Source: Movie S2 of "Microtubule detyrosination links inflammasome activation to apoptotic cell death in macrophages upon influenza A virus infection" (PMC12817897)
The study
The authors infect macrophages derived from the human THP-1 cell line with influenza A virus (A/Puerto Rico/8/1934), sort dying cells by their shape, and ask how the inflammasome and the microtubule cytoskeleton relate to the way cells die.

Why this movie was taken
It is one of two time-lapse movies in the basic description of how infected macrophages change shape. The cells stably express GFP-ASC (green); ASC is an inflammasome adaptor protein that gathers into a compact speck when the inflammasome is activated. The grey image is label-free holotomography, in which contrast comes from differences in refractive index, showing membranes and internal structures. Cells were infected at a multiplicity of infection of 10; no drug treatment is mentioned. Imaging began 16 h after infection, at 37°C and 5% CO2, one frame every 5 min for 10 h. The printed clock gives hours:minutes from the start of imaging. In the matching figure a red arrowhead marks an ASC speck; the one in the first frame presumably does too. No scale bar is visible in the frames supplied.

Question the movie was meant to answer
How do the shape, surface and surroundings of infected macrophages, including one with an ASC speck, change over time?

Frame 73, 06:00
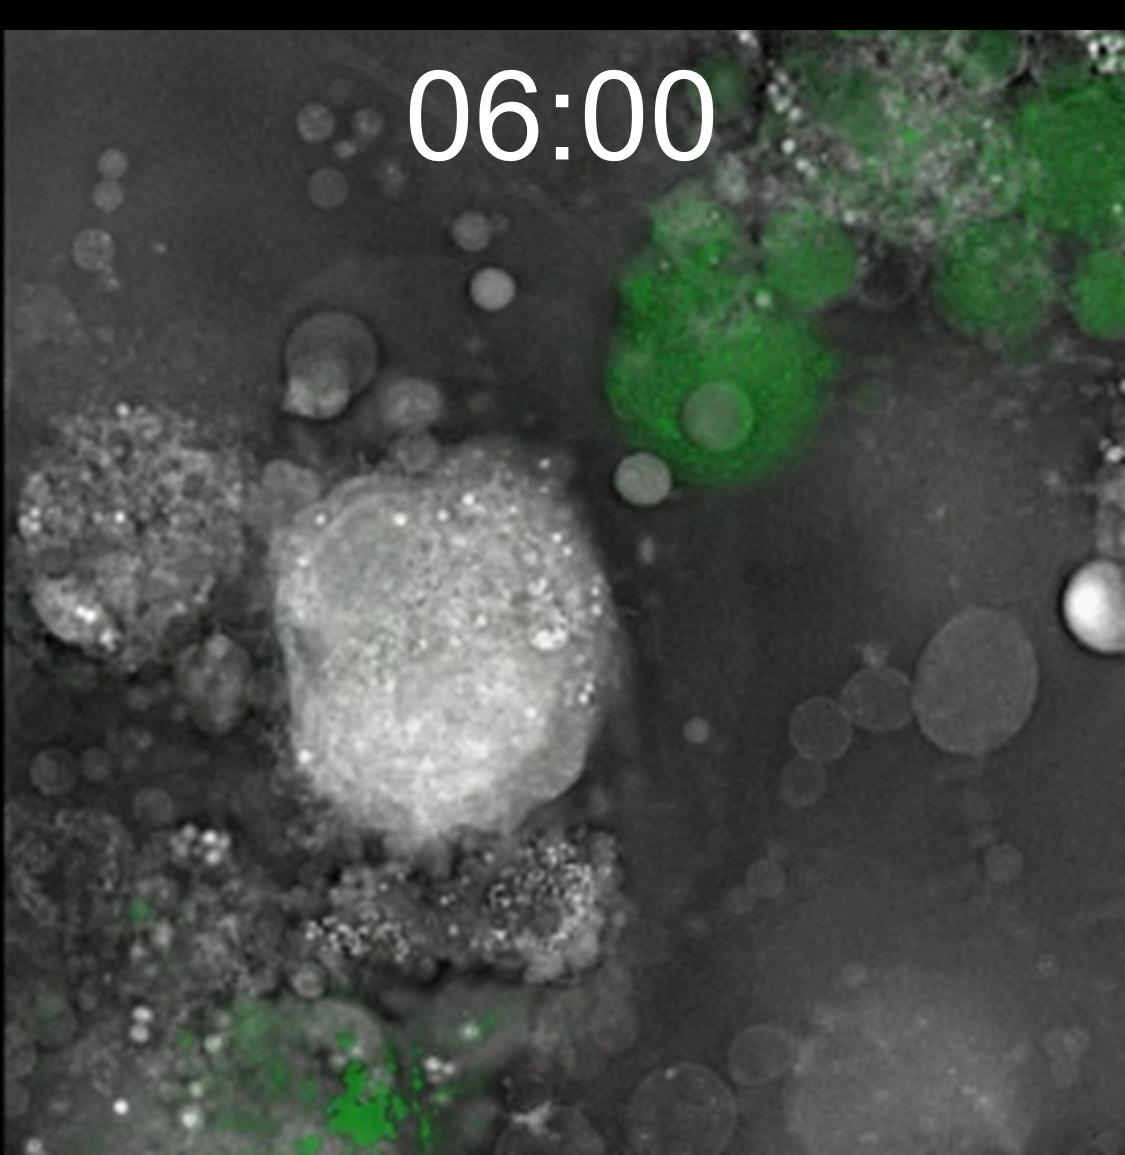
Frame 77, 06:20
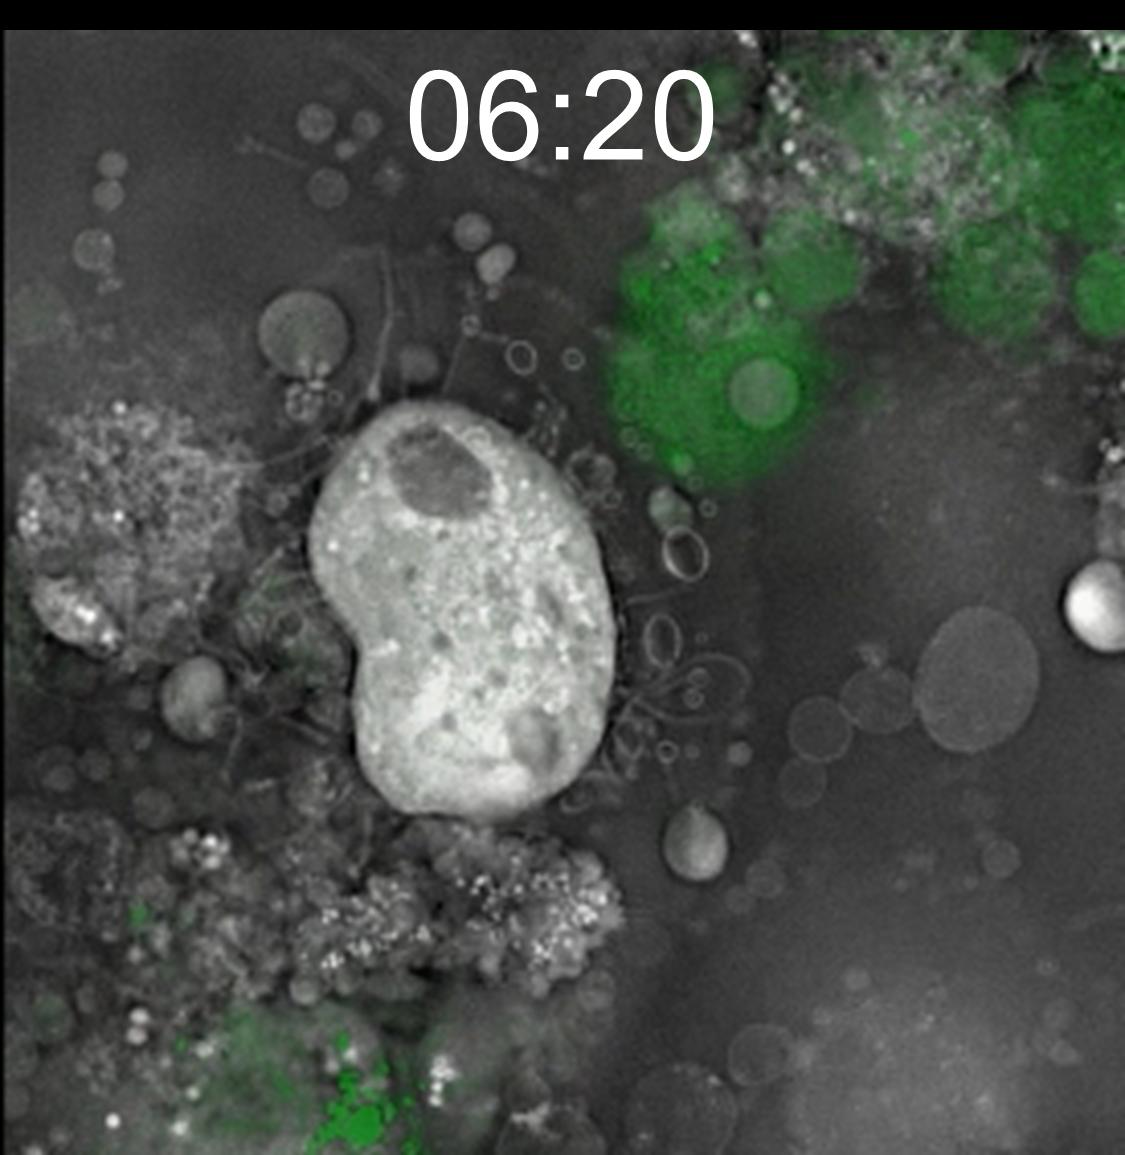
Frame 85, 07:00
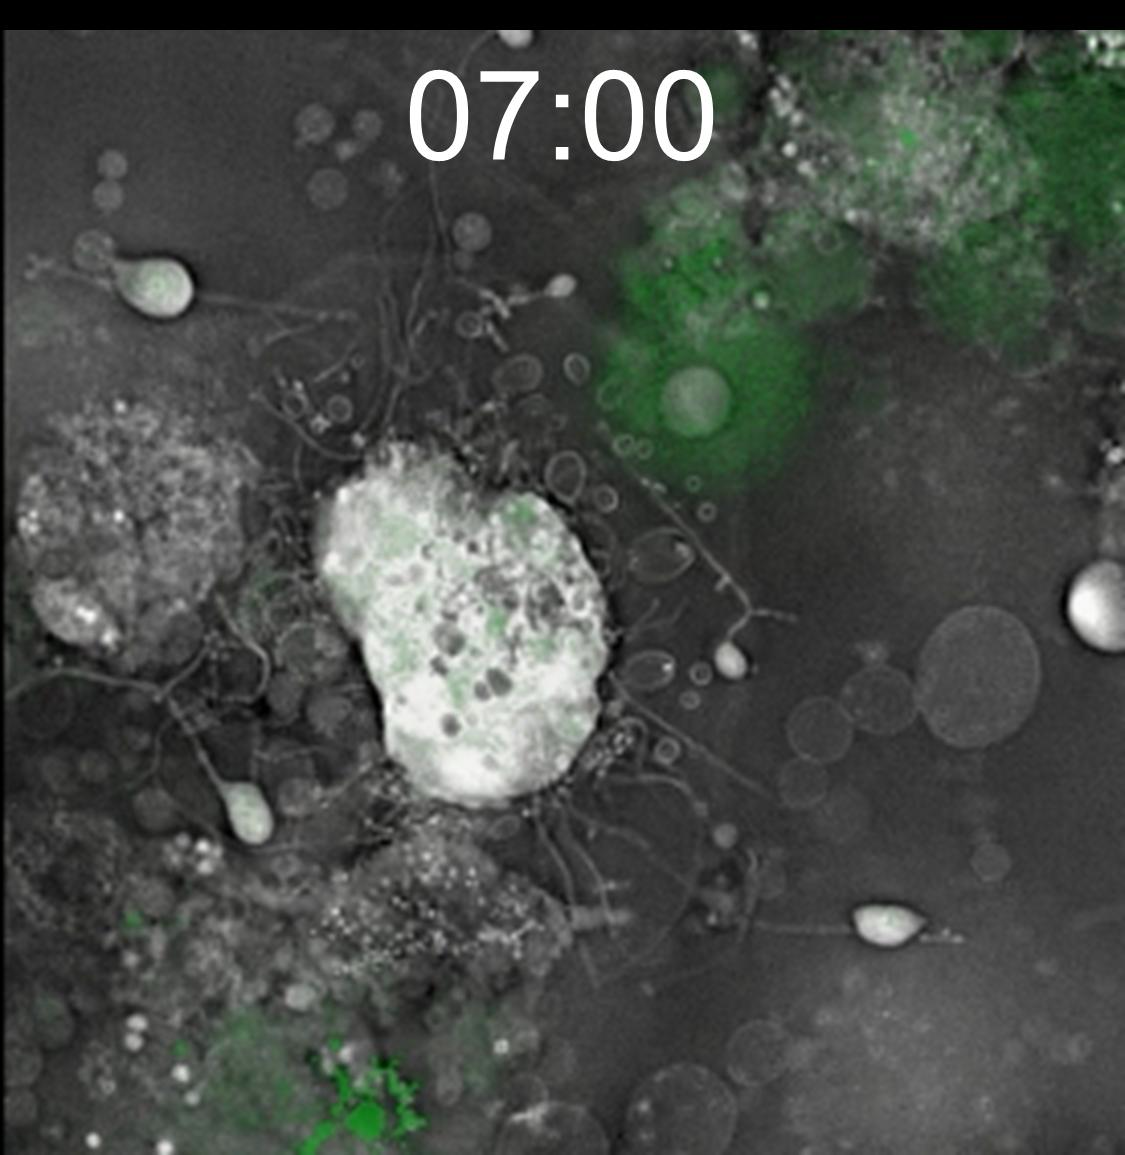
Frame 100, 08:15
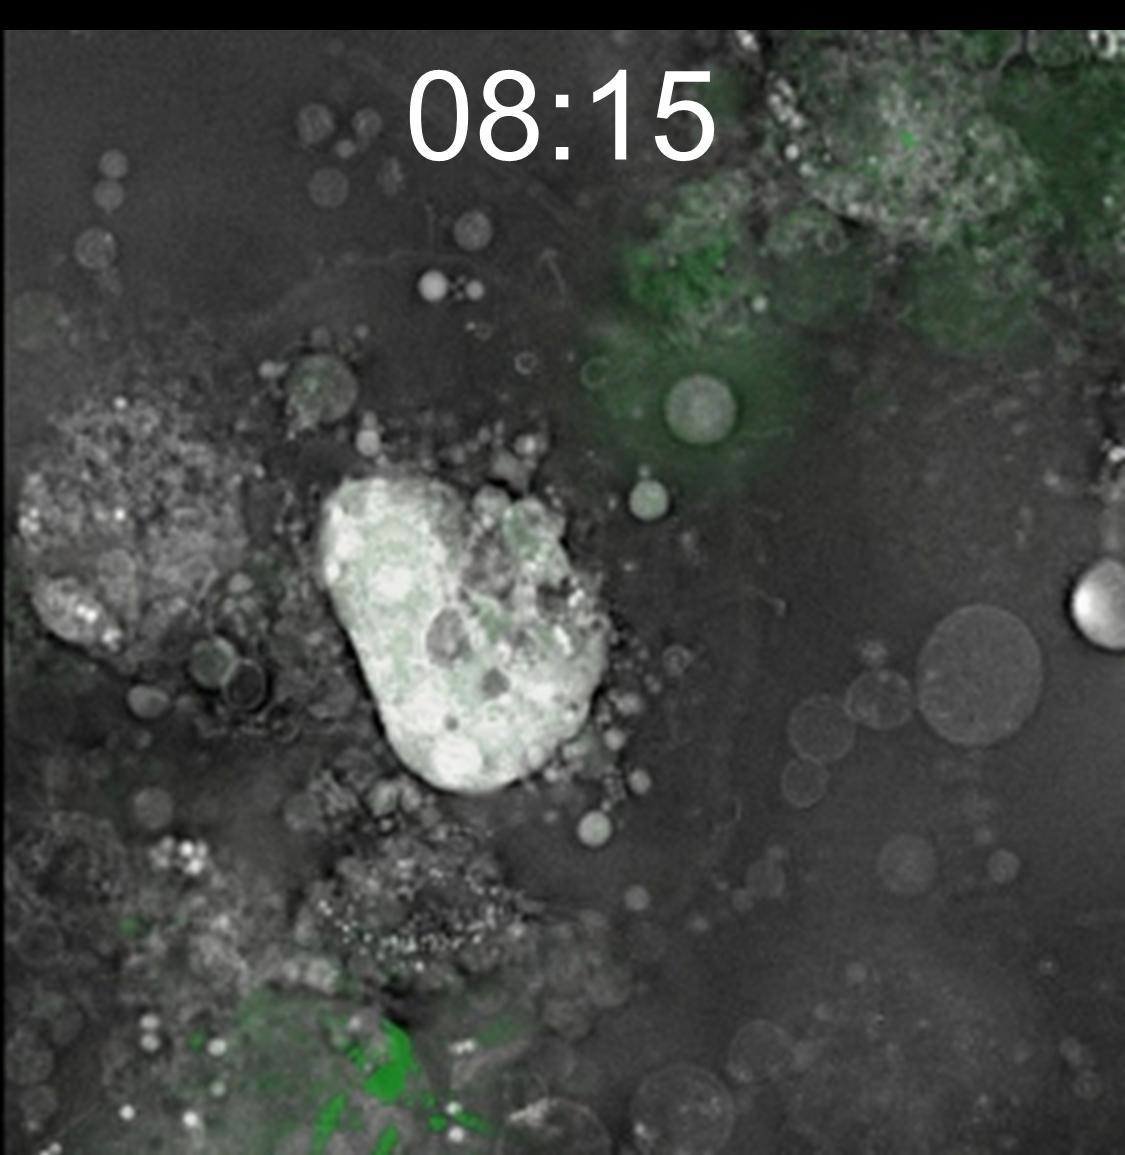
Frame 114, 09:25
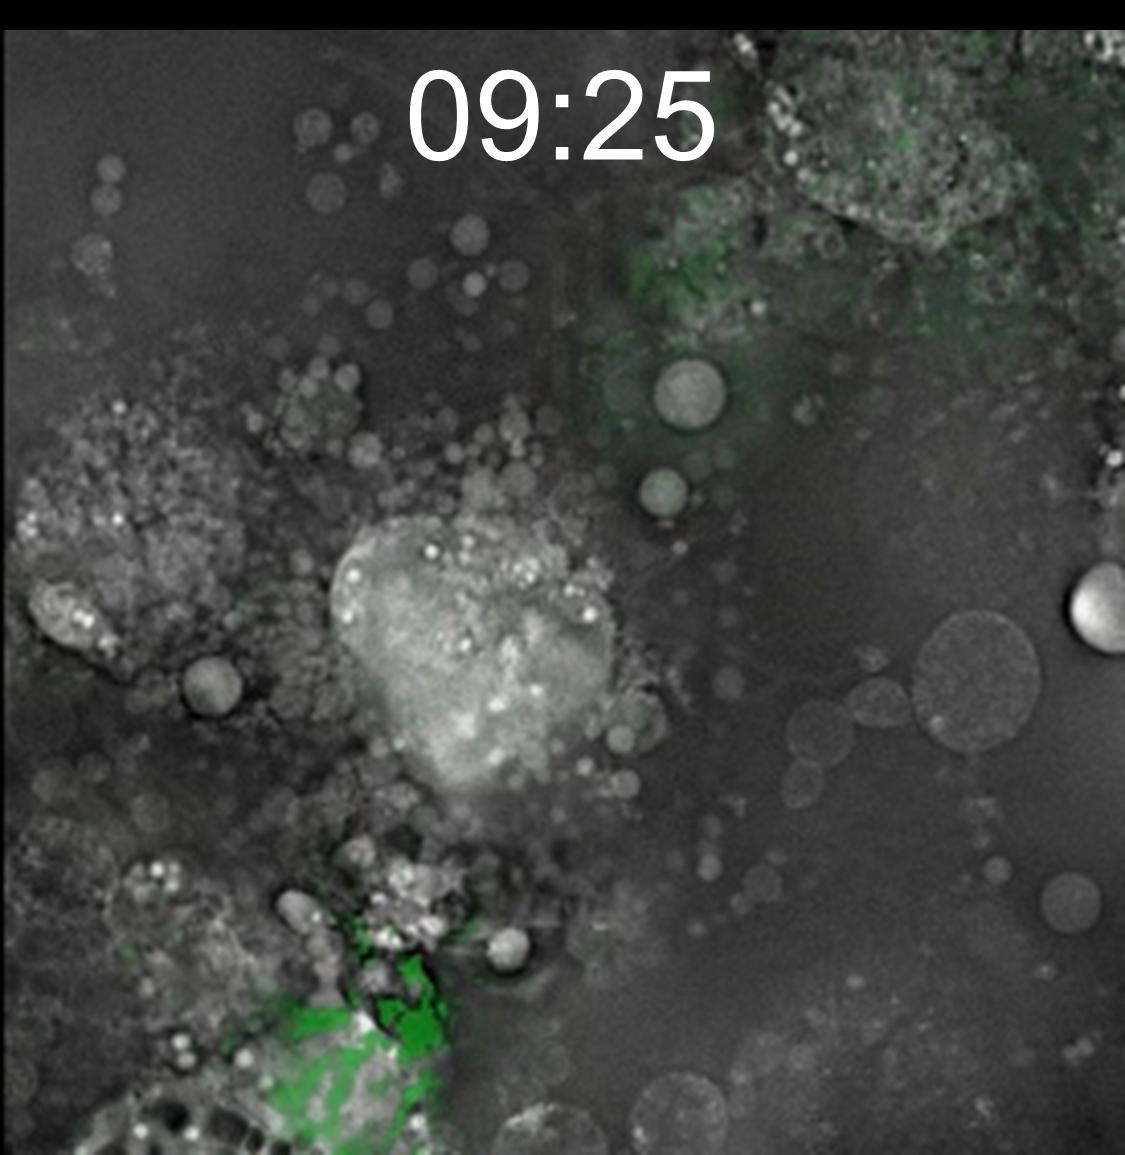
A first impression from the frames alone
A macrophage first seen with an ASC speck condenses and holds its contents for almost three hours, then loses them slowly without ballooning. Frames: the body rounds abruptly at 06:00. Its refractive index then rises as it shrinks, mainly by 06:40, and stays high until about 08:50. It falls over roughly an hour to a granular remnant, with dense granules staying in place. Knowledge: caspase-1/gasdermin D lysis is usually fast and swelling. Inference: the cell may lose water and ions through small pores or channels while keeping macromolecules, with a separate late lytic step such as ninjurin-1 or secondary necrosis. A speck followed by apoptosis-like condensation could mean that gasdermin D is blocked or bypassed in this cell. One cell only.

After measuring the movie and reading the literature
Flu-infected macrophage condenses, then leaks hours later
One flu-infected macrophage that had earlier shown a fading inflammasome-like green dot rounded up, became denser, kept most of its contents for nearly three hours and then lost them over about an hour without ballooning, much as an uncleared apoptotic cell would do.

Macrophages that assemble an inflammasome usually die fast: gasdermin D pores let water in, the cell balloons and its contents escape. The one arrowed cell of Movie S1 shows this. A speck appears at 00:50, cytosolic contrast falls from 87 to 27 display units within 15 min, and the membrane balloons.

The one arrowed cell of Movie S2 does not, and the first reader described it correctly. At 06:00 it rounds within one frame. Over the next 40 min its outline shrinks by about 23% while brightness rises, so area times brightness stays nearly constant. It sheds vesicles and long filaments. It stays dense until about 08:50, and its weak green signal holds until about 09:20. Both then fade, with time constants near 39 and 23 min, without a ghost membrane.

Some measurements weaken this. The summed slice signal drifts down by about a quarter during the hold. Background drifts by 12-17 units late. Fewer than half of the granules rematch over 45-50 min, though chance gives 17%. From frame 114 granule contrast holds while diffuse signal drops by more than two thirds, so loss of soluble material is likelier than defocus, but height was not measured.

The simplest reading is apoptosis followed by secondary necrosis in a dish without effective clearance. No permeability dye, caspase reporter or gasdermin test exists for this cell, so sequence is seen and cause is not. The paper supports the apoptotic part with active caspase-3 in a comparable cell and says some speck-positive cells do not swell. It does not describe the long retention or late leak, and its Fig 2 labels the dense cell 'Ruptured' while most contents are still held.

Gasdermin D being blocked or bypassed has precedent in gasdermin D-deficient cells, but is untested here. The arrowed dot fades from 45-59 to 3-7 units by about 01:50, over four hours before death, while the Movie S1 speck persists after lysis. It may be degraded, bleached, out of view, or an engulfed aggregate; a green peak of 24 at frame 90 was not tracked. One green neighbour without an obvious speck also blebs and loses signal gradually.

Gradual leakage after apoptosis is established, as are beaded protrusions in THP-1 apoptosis. This is one clear example of a known sequence, with a correction to a figure label. Next: follow many cells from speck birth with a small dye, a large dextran and a caspase-3 reporter, and mix GFP-ASC with unlabelled cells.

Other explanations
1. Caspase-1-driven apoptosis with gasdermin D bypassed, as the paper proposes for such cells (about 40%, a sub-case of the best explanation). For: Fig 4E, and the caspase-1 inhibitor lowering total death. Against: the dot fades by about 01:50 and death starts at 06:00, whereas the 1 Movie S1 cell collapses within about 15-25 min of its speck and keeps the speck; the inhibitor did not change the pyroptotic/apoptotic proportions. Untested here.

2. The dot was an engulfed or degrading GFP aggregate, so this is virus-induced apoptosis without the cell's own inflammasome (about 30%, also a sub-case). For: fading, almost no diffuse GFP in this cell, green round bodies in or over it, green aggregates in a neighbour. Against: bleaching, focal movement or autophagy of a real speck would look the same; no uptake event was seen; the authors call it a speck. Untested.

3. Small pores open from about 06:00 with a late ninjurin-1 rupture (about 18%). For: the summed signal falls from 06:45. Against: core green is retained to 09:20 and there is no swelling. Untested.

4. Thickening then vertical movement or defocus (about 7% for the late loss; a larger share of the 06:00 jump). For: height not measured; granule contrast rises over frames 106-114 and under half of granules rematch over 45-50 min, so the plane or contents did shift. Against: from frame 114 granule contrast holds while diffuse signal falls by more than two thirds of its excess over background, about 80 to 22.

5. Display rescaling, saturation or splicing (below 3%). Background drifts by 12-17 units late, but a remote vesicle does not, and there are no duplicate frames.

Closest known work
Nearest opened: PMC6505044 (passages): caspase-1 starts apoptosis in gasdermin D-deficient cells, followed by gasdermin E-dependent secondary necrosis, and lysis occurs later even without gasdermin E. Same sequence; differs in gasdermin D loss, no virus, no RI record. What is left as new: one label-free time course of hold and leak in 1 infected cell that had shown an ASC dot.

PMC7190276 (passages): gasdermin D-null macrophages form apoptotic bodies briefly, then quickly balloon. Differs: this cell stays dense for hours and does not balloon.

PMC8720079 (passages): permeabilisation in secondary necrosis is gradual, with a sublytic phase and size-dependent dextran passage. Same kind of leak; other cell and trigger.

PMC4490561 (passages): beaded apoptopodia of apoptotic THP-1 monocytes, 4 h imaging, no virus.

PMC6288192 (passages): THP-1 apoptotic cells still reach secondary necrosis without gasdermin E.

PMC12454662 (passages): ninjurin-1 mediates lysis of IAV-infected macrophages; knockouts stay as balloons. Differs: no balloon here.

PMC11174527 (passages): holographic tomography finds relatively high RI in apoptosis; loss phase not seen in the passages read.

PMC7210108 (abstract only): apoptotic bodies from IAV-infected monocytes.

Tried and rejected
Saturation, display rescaling, duplicate frames and drift: rejected as main cause, though background drifts 12-17 units late. Late fade as vertical movement: made unlikely, not excluded, by stable granule contrast from frame 114. A faint ghost balloon hidden by gain: not seen at 2x. A speck after death: no compact green peak at 09:30-10:00 (2.6-4.2), while Movie S1 shows its speck after lysis (12-25) by the same measure; a green peak of 24 at frame 90 inside the dense body is unexplained and was not tracked, so a buried speck at that time is not excluded. Segmentation before frame 73 is cut by box edges and used only for the trend. Dry mass was not computed: no height or calibrated RI.

